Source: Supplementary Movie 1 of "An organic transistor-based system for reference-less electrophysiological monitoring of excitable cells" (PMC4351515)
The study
The authors build a thin, flexible plastic chip carrying organic transistors and passive metal microelectrodes, culture electrically excitable cells on it, and test whether the transistors can record the cells' electrical activity without an external reference electrode.

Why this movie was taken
It belongs to the check of how cells fare on the chip materials. The cells are primary cardiomyocytes from rat embryos (embryonic day 18), cultured on the chip surface. The text mentions calcium imaging and cites Movies 1 and 2 together, for intracellular calcium and for cell movement; it does not say which movie shows which. The single greyscale panel looks like fluorescence, in which brighter would mean more calcium, but this is not confirmed and the indicator is not named. The chip carries patterned metal pads (sensing pads 50 to 150 µm across) and tracks; nothing in the frames is labelled. No drug treatment is mentioned for this movie. Frame interval and scale are not given.

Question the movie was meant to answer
Do brightness or cell position change over time in this culture, and if so, where and with what timing?

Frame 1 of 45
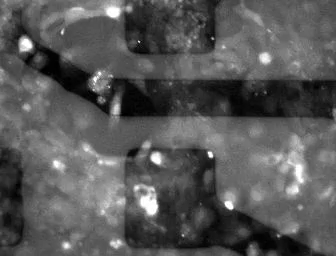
Embryonic rat heart cells have settled on the chip as a patchy, nearly continuous layer that crosses both the plastic and the opaque metal pads and tracks. Ventricular-type muscle cells from this stage normally beat in culture without stimulation: an action potential opens L-type calcium channels, the entering calcium releases more from the sarcoplasmic reticulum, and the rise drives the myofilaments to shorten before SERCA and sodium-calcium exchange clear it. Gap junctions pass the excitation between neighbours, so a well-coupled layer should brighten and twitch almost together, if this signal does report calcium. The movie can test whether that coupling and beating survive on these materials.

Here the layer is probably between beats, though one frame cannot separate rest from activity. Most cells give a dim, diffuse signal, and elongated cells reach across metal edges, which suggests they adhere there; smooth areas beside the angled track look cell-free. The small, rounded, very bright bodies, including the clump on the central pad, may be dying cells with uncontrolled calcium or cells piled up, and only a lack of cycling would favour the first. Cells look darker over metal, probably because it changes the background light, so each region should be compared only with itself over time.

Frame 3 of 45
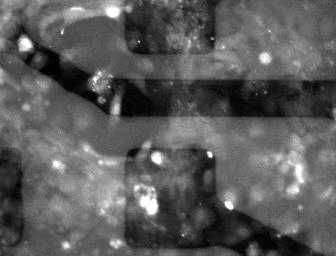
Much of the culture has probably begun one shared calcium transient. By frame 3 the signal rises together in a connected network that runs from the layer left of the central pad, over that pad, across the gap and the horizontal track to the upper pad, and on to cells at the outer end of the angled track, where the rise is strongest at about 30%; it is about 10% in the gap. Cells farther along the horizontal track join, while the patch beside the angled track stays level, as expected if it is cell-free, and so do most cells to the right of the central pad. A shared rise on metal and plastic fits excitation spreading through gap junctions, though it is nearly complete in one frame, so no direction shows.

The elongated cell beside the upper pad does the opposite: it stays bright at frame 2, then fades as SERCA and sodium-calcium exchange probably clear its calcium, so it is not firing with the network.

The network also twitches. Two bright bodies near the central pad's upper edge are drawn together by about 2% of their spacing and a bright body on the angled track shifts, while the metal edges stay fixed. They are probably tugged by cells whose myofilaments are shortening. Several bright bodies saturate the image, so small calcium changes in them would be hidden.

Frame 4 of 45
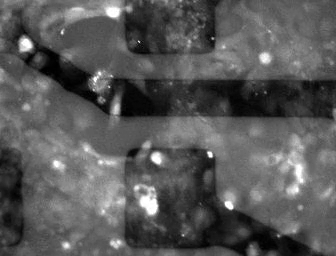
The network is now past its peak and probably lowering its calcium. Its signal falls by about four fifths in the gap and clearly in the layer left of the central pad, while the cell-free plastic holds its level, which argues against a lamp change. A rise mostly complete in one frame and a partial fall in the next fit a cardiac transient: release from the sarcoplasmic reticulum is abrupt, whereas SERCA and sodium-calcium exchange take longer.

The cells do not recover evenly. Those at the outer end of the angled track are almost back to rest, whereas those farther along the horizontal track keep over a third of their rise. Excitation may therefore have reached the left side first, though slower clearance on the right would look the same.

The two bright bodies at the central pad's upper edge have moved only partly back apart. Contraction is thus outlasting the calcium peak, as expected when myofilaments relax after calcium has been removed. The slender cell crossing the track neither moves nor cycles, so it is not visibly taking part.

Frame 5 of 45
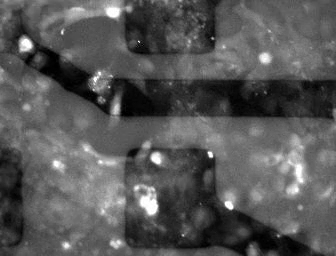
The network has returned to rest, probably because SERCA and sodium-calcium exchange have finished bringing cytosolic calcium down. Its remaining signal disappears over the gap, the track, the adjoining pad and the layer to the left, and the cell-free plastic stays level, so the fall belongs to the cells. The whole transient therefore lasts about two frames after its peak, and there is no new upstroke yet from which to judge a beat rate.

The two bright bodies at the central pad's upper edge are back at their starting positions. Cells around them have probably relaxed, which closes one complete cycle of calcium release, shortening and recovery.

The elongated cell beside the upper pad stays dim, with its calcium probably still low. The cells around the bright branched clump and the slender cell crossing the track show no clear change.

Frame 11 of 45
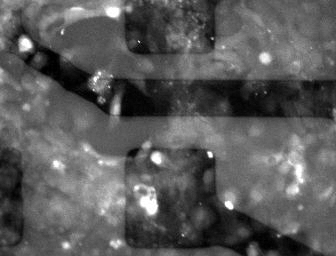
The network probably fires its second calcium transient at the end of this interval. It stays low for several frames, then brightens at frame 11 over the gap, track, adjoining pad, left layer and outer end of the angled track, to nearly the height of the first rise, while the cell-free plastic holds steady. The same territory rising again about eight frames later suggests a unit that fires repeatedly, as gap-junction coupling would allow, though two events do not establish a rhythm.

The quiet phase is not silent everywhere. The elongated cell beside the upper pad flashes at frame 6 and again at frame 10, so it probably fires by itself about every four frames, much faster than the network. Small spots at the left edge of the central pad and below the upper pad also brighten around frames 9 and 10. They may be single cells releasing calcium before the shared beat, as a refilled sarcoplasmic reticulum can do.

The bright bodies at the central pad's upper edge start to draw together at frame 11, so contraction is under way again.

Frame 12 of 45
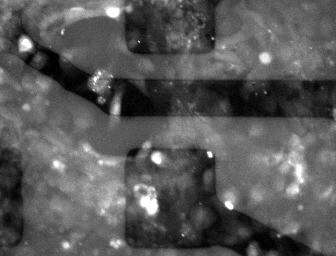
The network is clearing its second calcium transient while its contraction is still near its height. Its signal falls by about half over the gap and the layer left of the central pad, with the cell-free plastic level, yet the two bright bodies at the pad's upper edge are drawn slightly closer than one frame earlier. Shortening that peaks after calcium is what excitation-contraction coupling predicts, because the myofilaments respond to calcium with a delay. It also argues that movement is not producing the brightness change.

Recovery is again uneven: cells at the outer end of the angled track have lost about three quarters of their rise, while those farther along the horizontal track have lost only about a quarter. The same order in two beats makes earlier excitation on the left more likely.

The very bright cell on the angled track shifts with this beat and starts back, so its surroundings contract. The granular rounded body and the slender cell there stay still and show no transient. The elongated cell beside the upper pad is dim between flashes.

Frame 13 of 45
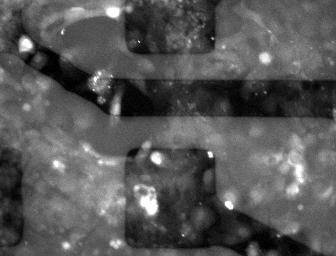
The network has returned to rest after its second event, probably as SERCA and sodium-calcium exchange complete calcium removal. Its signal comes back to the earlier quiet level over the gap, pad and left layer, with only a trace left farther along the horizontal track, while the cell-free plastic stays level. The second decline again takes two frames, repeating the abrupt-release, slower-clearance course of the first event.

The elongated cell beside the upper pad, on its right, starts to brighten as the network reaches rest. This would be its fourth rise, after frames 1, 6 and 10, while the network has fired twice. A faster rhythm of its own is therefore the simplest reading, with little electrical coupling to the network.

The two bright bodies at the central pad's upper edge are back in place and the small cell straddling that edge has recovered its position, as expected if the muscle around them has relaxed. The slender cell crossing the track remains still.

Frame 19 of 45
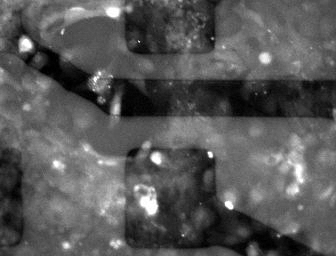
The network rests for most of this interval, then starts its third calcium transient at frame 19. The signal over the gap reaches about 40% of the usual rise, while the cell-free plastic stays level. This frame catches the upstroke part-way and shows its order: cells at the outer end of the angled track and left of the central pad are about half-way up, but those farther along the horizontal track only about a quarter. Together with the earlier recovery on the left, this favours excitation spreading from the left side to the right, probably through gap junctions.

The bright bodies at the central pad's upper edge have hardly moved yet. Calcium is thus rising before the cells shorten, as excitation-contraction coupling requires.

The elongated cell beside the upper pad flashes at frames 14 and 17 while the network is at rest, so it keeps firing every three to four frames by itself. Small spots at the left edge of the central pad and below the upper pad brighten again shortly before the upstroke, probably single cells releasing calcium early.

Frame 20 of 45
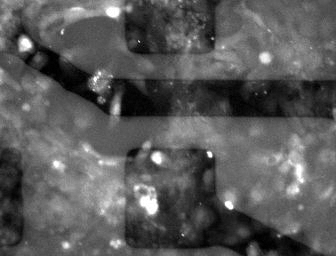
The network reaches the top of its third calcium transient. The rise that began a frame earlier more than doubles over the gap, pad and left layer, and quadruples farther along the horizontal track, so the right-hand cells catch up, while the cell-free plastic stays level. Upstrokes at frames 3, 11 and 19–20 are about eight frames apart, which makes spontaneous, regular pacing convincing.

Contraction now follows. The two bright bodies near the central pad's upper edge are pulled together by about 2–3% of their spacing and the very bright cell on the angled track shifts too, while the metal edges stay fixed. They had hardly moved one frame earlier, when calcium was already rising, so shortening trails calcium as excitation-contraction coupling predicts.

The elongated cell beside the upper pad also brightens, but three frames after its last flash, as its own rhythm would give. This coincidence with the network is therefore probably chance, not coupling.

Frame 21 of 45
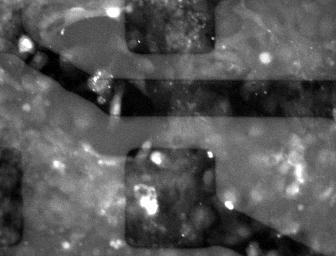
The network is well past its third peak and is clearing calcium. Its signal drops by more than four fifths over the gap, pad and left layer, while the cell-free plastic stays level, again an abrupt release followed by removal through SERCA and sodium-calcium exchange. Cells at the outer end of the angled track are already at rest, whereas those farther along the horizontal track keep about a quarter of their rise; the left side both rose and fell first, which fits a travelling excitation better than uneven clearance.

The two bright bodies near the central pad's upper edge have moved most of the way back apart, so the cells pulling on them are relaxing. The same inward shift and return came with the two earlier beats, making a mechanical twitch the best reading.

The elongated cell beside the upper pad also dims. Its flash coincided with this beat, but it has flashed several times while the network was quiet, so this does not show coupling.

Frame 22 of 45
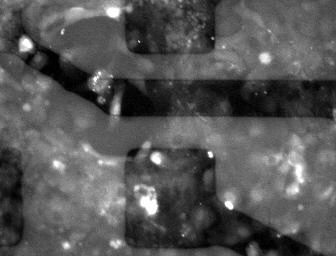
The network has reached rest after its third event, probably with SERCA and sodium-calcium exchange holding cytosolic calcium low. The last of its signal over the gap, track and adjoining pad disappears, while the cell-free plastic beside them stays level. All three events share a quick rise and a decline complete within about two frames, which makes a stereotyped, self-generated transient the best reading.

The two bright bodies near the central pad's upper edge are back at their resting spacing, so the muscle around them has relaxed in step with the fall in calcium. Three rounds of tug and release, each trailing a calcium rise, tie this movement to the beat.

The elongated cell beside the upper pad is dim between flashes. The slender cell crossing the track stays steady and still, so it is either not a muscle cell or not excited. The brightest bodies saturate the image, so their calcium cannot be judged.

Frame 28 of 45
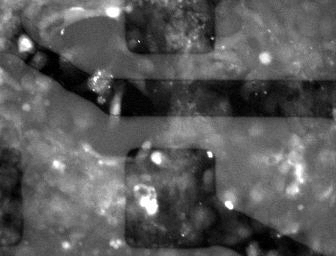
The network fires its fourth calcium transient after another quiet phase. Its signal stays low through frame 27, then rises in a single frame over the gap, track, pad, left layer and outer end of the angled track, while the cell-free plastic stays level. Upstrokes at frames 3, 11, 19–20 and 28 put the period at about 8.4 frames with little variation, as expected of one dominant pacemaker.

The bright bodies at the central pad's upper edge draw together with this upstroke, and the small cell straddling that edge shifts with them. Between beats they hold still, so this is a twitch of the cells around them.

The elongated cell beside the upper pad flashes twice while the network rests, at frames 23–24 and 27, and has dimmed by frame 28. It keeps its own rhythm of about three and a half frames, so it is probably electrically isolated from its neighbours.

Small spots near the upper pad, at the left edge of the central pad and far along the culture's right side brighten at frames 26 and 27, again just before the beat, probably local calcium release as stores refill.

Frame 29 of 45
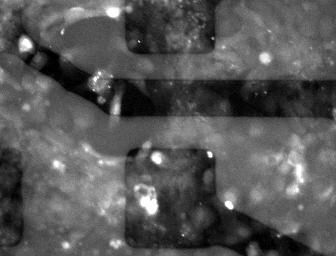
The network is past its fourth peak and is clearing calcium while still contracted. Its signal falls to about a third over the gap and the left layer, with the cell-free plastic level, but the two bright bodies at the central pad's upper edge are still pulled together, one of them slightly more than at the peak. As in the second beat, shortening lags the calcium that drives it.

The left side again recovers first: cells at the outer end of the angled track have lost about nine tenths of their rise, those farther along the horizontal track less than half. The layer left of the central pad takes part fully in this beat, joined to the gap over the pad, below the cell-free patch.

The small cell straddling the pad's upper edge is also still displaced, so it either contracts or is tugged. The elongated cell beside the upper pad stays dim between its flashes.

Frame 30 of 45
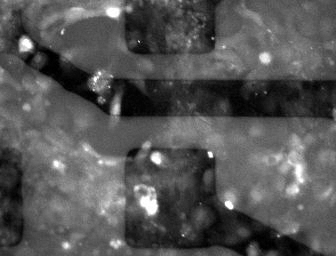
The network has returned to rest after its fourth event, probably through SERCA and sodium-calcium exchange. Its signal is back at the quiet level over the gap, track, adjoining pad and left layer, while the cell-free plastic stays level.

The two bright bodies at the central pad's upper edge and the small cell straddling it return to their resting positions in this interval. Relaxation therefore comes about one frame after most of the calcium signal has gone, as expected if the myofilaments let go of calcium and re-lengthen more slowly.

The elongated cell to the right of the upper pad starts brightening just as the network reaches rest. It last flashed at frame 27, so the three-frame interval fits its own fast rhythm and no link to the network's beat is needed. In other work, two heart cells that do not touch beat at independent rates (PMC3123623), so weak or absent coupling is a reasonable guess here.

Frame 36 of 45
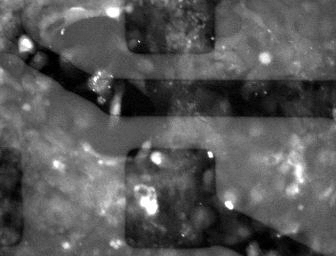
The network starts its fifth calcium transient on schedule, and frame 36 catches it part-way. The signal stays low through frame 35, then rises over the gap, track, pad and left layer while the cell-free plastic stays level. Cells at the outer end of the angled track and left of the central pad are near their full height for this beat, but those farther along the horizontal track are under half-way. As in the third beat, excitation appears to start on or beyond the left side and reach the right last, although the pacemaker itself is not located.

The bright bodies at the central pad's upper edge have moved only slightly, although calcium has already risen well, so shortening again lags release.

The elongated cell beside the upper pad peaks at frame 31 and flashes again at frame 34, holding its own rhythm while the network rests. Small spots brighten just before the beat, at the left edge of the central pad at frame 34 and at the outer end of the angled track at frame 35. The latter lies where the beat arrives earliest, so early release there could help trigger it.

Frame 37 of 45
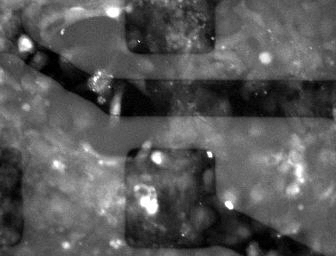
The network reaches the top of its fifth transient on the right while its left edge already recovers. The signal climbs further over the gap and pad and doubles farther along the horizontal track, but falls at the outer end of the angled track; the layer left of the central pad is near its peak. A lead on the left in both rise and fall is what a travelling excitation would give, with a delay across the culture of roughly a third of a frame.

Contraction now arrives in full. The two bright bodies near the central pad's upper edge are pulled together by about 2–3% of their spacing while the metal edges stay fixed, having barely moved a frame earlier when calcium was already rising. The same inward shift came with every earlier beat, so mechanical beating is well supported, and its delay behind calcium fits activation of the myofilaments.

The elongated cell beside the upper pad is dim and ignores this beat.

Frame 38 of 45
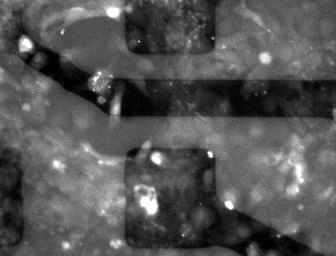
The network has cleared most of its fifth transient. Its signal falls close to rest over the gap, pad and left layer, with a small remainder farther along the horizontal track, while the cell-free plastic stays level; SERCA and sodium-calcium exchange are probably completing the removal.

The two bright bodies at the central pad's upper edge have moved most of the way back apart, as they did at this stage of every earlier beat, so the cells that tug them are relaxing.

The elongated cell to the right of the upper pad flashes as the network falls, four frames after its flash at frame 34. Several of its flashes have come two to three frames after a network upstroke, but just as many came in mid-rest and one during a beat, so the apparent lag is what a faster, independent rhythm would produce. It has fired about twice for each network beat. In other cultures, reduced connexin-43 is thought to let each cell's intrinsic rhythm show (PMC4452796), and poor coupling is my guess for this cell too.

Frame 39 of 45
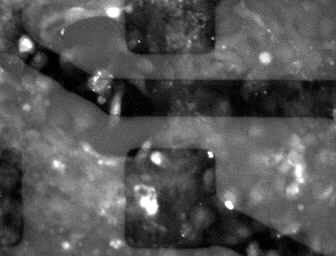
The network is at rest again, probably with SERCA and sodium-calcium exchange holding cytosolic calcium low. The last of its signal over the gap, track, adjoining pad and left layer is gone, while the cell-free plastic stays level. Timed from its peak, this beat recovers within about two frames, like the others, so store refilling and clearance are not visibly slowing from beat to beat.

The elongated cell to the right of the upper pad already fades after its frame 38 flash. Its transients are about as brief as the network's, which fits a calcium spike rather than a slow drift, but it spends much less time at rest between them.

The bright bodies at the central pad's upper edge are back at their resting spacing, as expected if nearby cells have relaxed. The slender cell crossing the track and most cells to the right of the central pad still take no part.

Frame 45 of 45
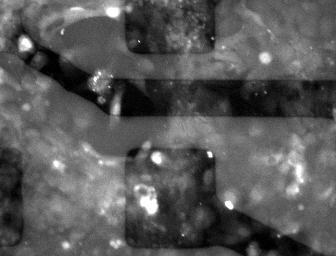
The network fires its sixth calcium transient as the movie ends. Its signal stays low through frame 44, then rises in one frame over the gap, track, adjoining pad, left layer and outer end of the angled track, at full height, while the cell-free plastic stays level. Upstrokes at frames 3, 11, 19–20, 28, 36–37 and 45 give a steady period of about 8.4 frames, so spontaneous pacing and shared excitation, probably through gap junctions, persist on both plastic and metal. The recording stops before this beat's recovery.

The two bright bodies at the central pad's upper edge draw together while the metal edges stay fixed. Every one of the six calcium rises has now brought this tug, which ties contraction to the calcium signal.

The elongated cell beside the upper pad flashes at frame 42 and rises again at frame 45. It has fired about thirteen times against the network's six, so its own pacemaker and weak or absent coupling are the best reading. A spot at the left edge of the central pad brightens at frame 43 and others at frame 44, once more just before the beat, probably local release of calcium.

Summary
Embryonic rat heart cells form a patchy layer across plastic and metal, and a large connected network in it, over a third of the field, fires six times without any stimulus mentioned. The network curves around a cell-free patch: from the layer left of the central pad, over that pad, across the gap and horizontal track to the upper pad, and on to the outer end of the angled track, with more cells farther along the horizontal track. It brightens at frames 3, 11, 19–20, 28, 36–37 and 45 and recovers within about two frames of each of the first five peaks. If the signal reports calcium, excitation probably opens L-type channels and triggers sarcoplasmic release, then SERCA and sodium-calcium exchange clear it. The left side rises and falls slightly before the right in repeated beats, so excitation probably travels left to right through gap junctions.

The network also contracts: bright bodies beside it are tugged at every beat, just after calcium rises. An elongated cell to the right of the upper pad keeps a much faster rhythm of its own. The brightest rounded bodies may be dying or overloaded, but they saturate the image, so their calcium cannot be judged.

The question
The movie answers the question well in frames, though not in seconds. Brightness changes: the network beats every 8.4 frames or so, with rises of about 10% in the gap and 30% at the outer end of the angled track, while cell-free plastic stays level, so the lamp is not the cause. Frames 19–21 and 36–38 show the order of rise and recovery best. The elongated cell flashes about thirteen times, every three to five frames.

Cell position changes a little, in time with the beats. Two bright bodies at the central pad's upper edge draw together by about 2–3% of their spacing at all six beats (3, 11–12, 20, 28–29, 37 and 45) and return within two frames after each of the first five, while metal edges stay fixed. At frames 19 and 36 calcium has risen but they have barely moved, and at 12 and 29 they remain displaced while calcium falls, so contraction follows calcium. Beat rate in seconds and the indicator's identity cannot be established.

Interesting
1. The elongated cell fires about twice as often as the network, and its flashes fall at any phase of the network's beat. I am confident of the separate rhythm, less so of the cause: missing gap junctions are likely, since heart cells that do not touch beat independently (PMC3123623), but it might also be another cell type. Connexin-43 and troponin staining, or pacing the network, would separate these.

2. The beat reaches the left side about a third of a frame before the far right and extends over plastic and metal without obvious block. I am fairly sure of the order, because both rise and fall are earlier, but not of where the pacemaker lies, which may be outside the view. Fast voltage imaging could map it and measure conduction across a metal edge.

3. Single-cell-sized spots, for example at the left edge of the central pad, brighten one to three frames before several beats and not straight after them. They may be spontaneous sarcoplasmic release as stores refill, and could help set the next beat. I have moderate confidence in the spots and low confidence in that role. Faster, higher-magnification imaging with ryanodine would test it.

